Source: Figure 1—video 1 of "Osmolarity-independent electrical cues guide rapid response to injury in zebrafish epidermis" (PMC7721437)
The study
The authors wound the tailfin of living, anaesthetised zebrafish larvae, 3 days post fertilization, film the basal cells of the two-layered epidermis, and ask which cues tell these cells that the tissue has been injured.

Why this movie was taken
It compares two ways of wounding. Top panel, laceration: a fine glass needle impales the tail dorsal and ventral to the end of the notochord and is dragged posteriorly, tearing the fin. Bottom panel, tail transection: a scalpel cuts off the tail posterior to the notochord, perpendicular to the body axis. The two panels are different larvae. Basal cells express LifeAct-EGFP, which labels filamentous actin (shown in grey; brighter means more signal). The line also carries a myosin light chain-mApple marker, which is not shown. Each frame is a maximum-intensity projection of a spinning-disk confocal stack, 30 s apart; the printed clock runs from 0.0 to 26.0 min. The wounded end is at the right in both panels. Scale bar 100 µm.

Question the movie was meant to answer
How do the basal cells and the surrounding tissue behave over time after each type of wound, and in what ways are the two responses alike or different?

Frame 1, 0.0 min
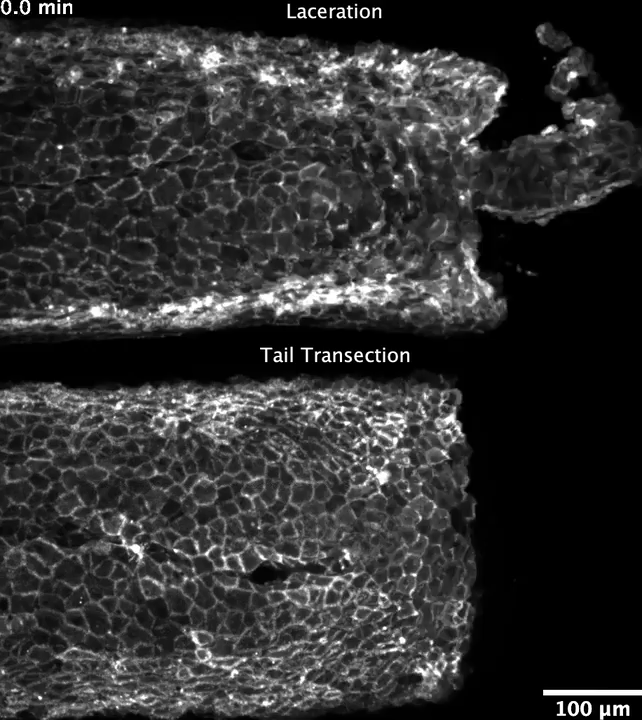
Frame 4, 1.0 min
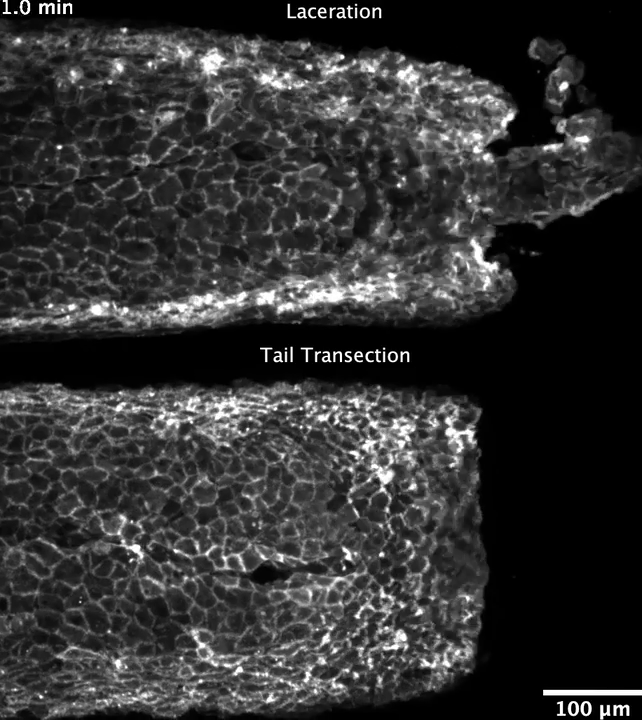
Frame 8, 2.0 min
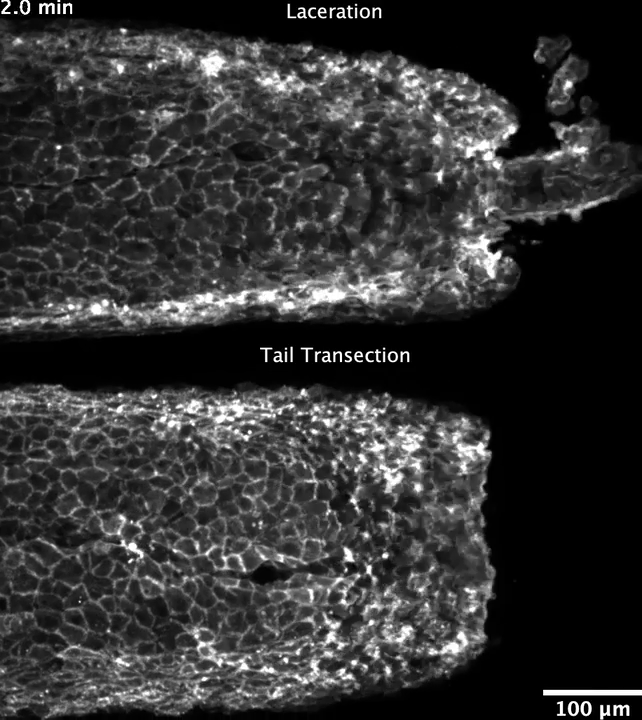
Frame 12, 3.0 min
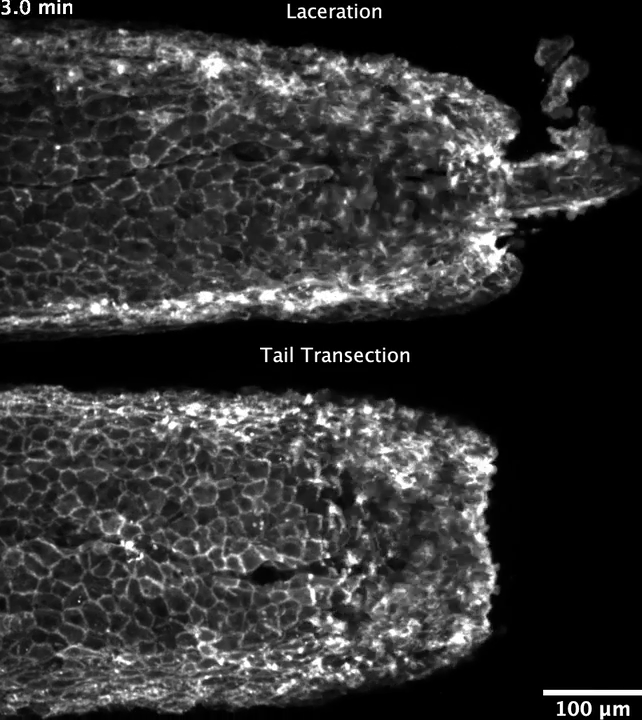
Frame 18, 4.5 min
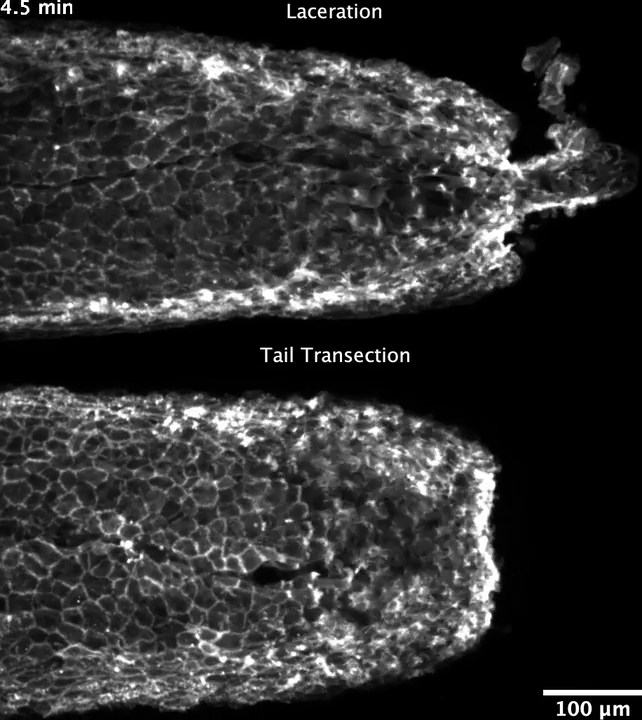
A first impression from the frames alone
A recruitment front that outruns the cells, slows, and stops at a finite distance. Seen: the limit of LifeAct disorder lies about 100 µm from the cut at 1.0 min, 145 µm at 2.0 min and about 160 µm at 3.0 min, then creeps to little over 200 µm by 8.0 min. Its first step of about 40 µm/min is several times the peak cell speed of about 10-12 µm/min, so cell displacement alone does not carry it. Polygons farther headward stay orderly and barely move. Inference: the early slowing resembles diffusion-like spread, but the later arrest is stronger than simple diffusion predicts. This suggests decay, a threshold, resealing of the wound, or a damped mechanical pull. Reaching about 200 µm in both fins hints at a length set by the tissue rather than by wound shape, but there is only one larva per wound and the time between wounding and clock zero is unknown.

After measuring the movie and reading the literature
Skin's wound response spreads, slows, then stalls
After a zebrafish tail fin is cut, the zone of skin cells that respond spreads away from the cut, slows within minutes and, in the one cut fin measured, stalls about a fifth of a millimetre away; the paper already reports this wave and plots its limited reach after tearing, but does not discuss the slowing.

Limits first: one transected larva was measured; no second one, no varied wound size and no recorded wounding time for this larva were available, so the cause of the stall and any 'tissue length' are untested.

When the tail is cut, basal skin cells near the edge lose their neat outlines, throw out actin-rich protrusions and crawl toward the wound. The reader noticed that the responding zone spreads headward, slows and stops. Tracking small patches between frames shows quiet tissue headward and restless tissue near the cut, with a boundary between. From the original edge the boundary lies at 154 µm in the first interval, 187 µm by about 2 min, 212-220 µm by 3-4 min and 228 µm at 9 min. Its speed is about 20 µm/min over the first two minutes and indistinguishable from zero from 4 to 9 min. The velocity-defined front is slower at first (8 µm/min) and its slowing is not statistically separate. The reader's 40 µm/min describes a single step. Cells move the other way, so they cannot carry the boundary. The stop is soft: peak speed dwindles from 6 µm/min at 154 µm to 0.7 at 236 µm.

Other recordings support slowing but not a common reach. The lacerated fin's velocity front plateaus, though its texture front keeps creeping. Another lacerated fin in hypotonic medium shows a stalled velocity contour, while its texture front runs to the edge of the field. In a close-up the disturbed zone advances and then holds. In isotonic salt the response is much reduced.

Simple diffusion from the edge at a fixed threshold would need wounding at least about 7 min before clock zero, yet the wounding procedure took about 1 min. I favour a cue that weakens with distance (about 50%). Tissue-wide shut-off is a serious rival (about 30%): all distances slow by about 11 min and velocity contours then retreat. Restless actin at the boundary until about 20 min argues that shut-off is not everything. LifeAct cannot say whether the cue is electrical, chemical or mechanical.

The paper already reports the wave, gives it 40 µm/min, and plots speed and displacement against distance in eight lacerated larvae, fading by about 250-300 µm. What is left is a remark that the front decelerates, plus one estimate of reach after transection. Gault et al. 2014 could not be read and may already show it. This is a sharper reading of a published kymograph, of modest interest.

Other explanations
1. Tissue-wide shut-off (resealing, damping) freezing the front: about 30%. For: at starting distances of 25-205 µm speed drops below 2 µm/min between about 4 and 11 min; velocity contours retreat at that time. Against: boundary decorrelation outlasts the advance (1 transected fin; also video 3).
2. Damped mechanical pull: about 10%. For: early long-range pull and gradual velocity decay. Against: bright junctions and lamellipodia at the front; paper's distant cells polarise without translocating.
3. Pre-set calcium domain: about 5%. A fairly sharp headward calcium limit is present in the first frame after wounding in 1 larva, but some cells light later beyond it, and the paper argues calcium does not directly trigger movement.
4. Drift, exposure or thresholds creating the front: <5%; they do shift distances by tens of µm.
5. Displacement carrying the front: excluded in this fin, direction is opposite.

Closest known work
PMC7721437 (opened; the source) is nearest: same wave, 40 µm/min, limited reach plotted for 8 lacerated larvae. Left as new: only that the front's speed falls, and a reach estimate in 1 transected fin. PMC11361710 (opened, passages; Fister 2024): basal keratinocytes move 58.9 µm in 1 h after transection v 205.7 µm after burn; isotonic medium blocks movement after burn; no front or stopping distance in passages read. Abstracts only: PMC3629559 (Drosophila calcium flash several rows back), PMC3963930 (finite-range keratinocyte calcium waves and model), PMC5990758 (backward velocity waves in culture). Gault et al. 2014, cited by the source for a similar wave, was not found and not read, so prior description there is not excluded.

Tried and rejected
Raw brightness: rejected because of exposure-like steps. The 7.75 min texture point: discounted, it spans a step. The 1 µm/min contour: contaminated by early recoil. Late laceration texture contours: noisy. Model ranking on 1.5-2 µm/min contours over 8 min: uninformative. Far-left calcium ratios in a check: meaningless on a near-black baseline. Video 3 scale bar was not detected, so no distances are claimed from it. 'Same reach in all fins': rejected as a claim; reach is threshold-dependent, the laceration texture front kept creeping, and the hypo fin's texture front (threshold 0.08) reached the field edge by about 4 min, roughly 200 µm from the initial notch, so its final reach is unmeasurable; at threshold 0.1 that contour fluctuates and collapses after about 6 min.

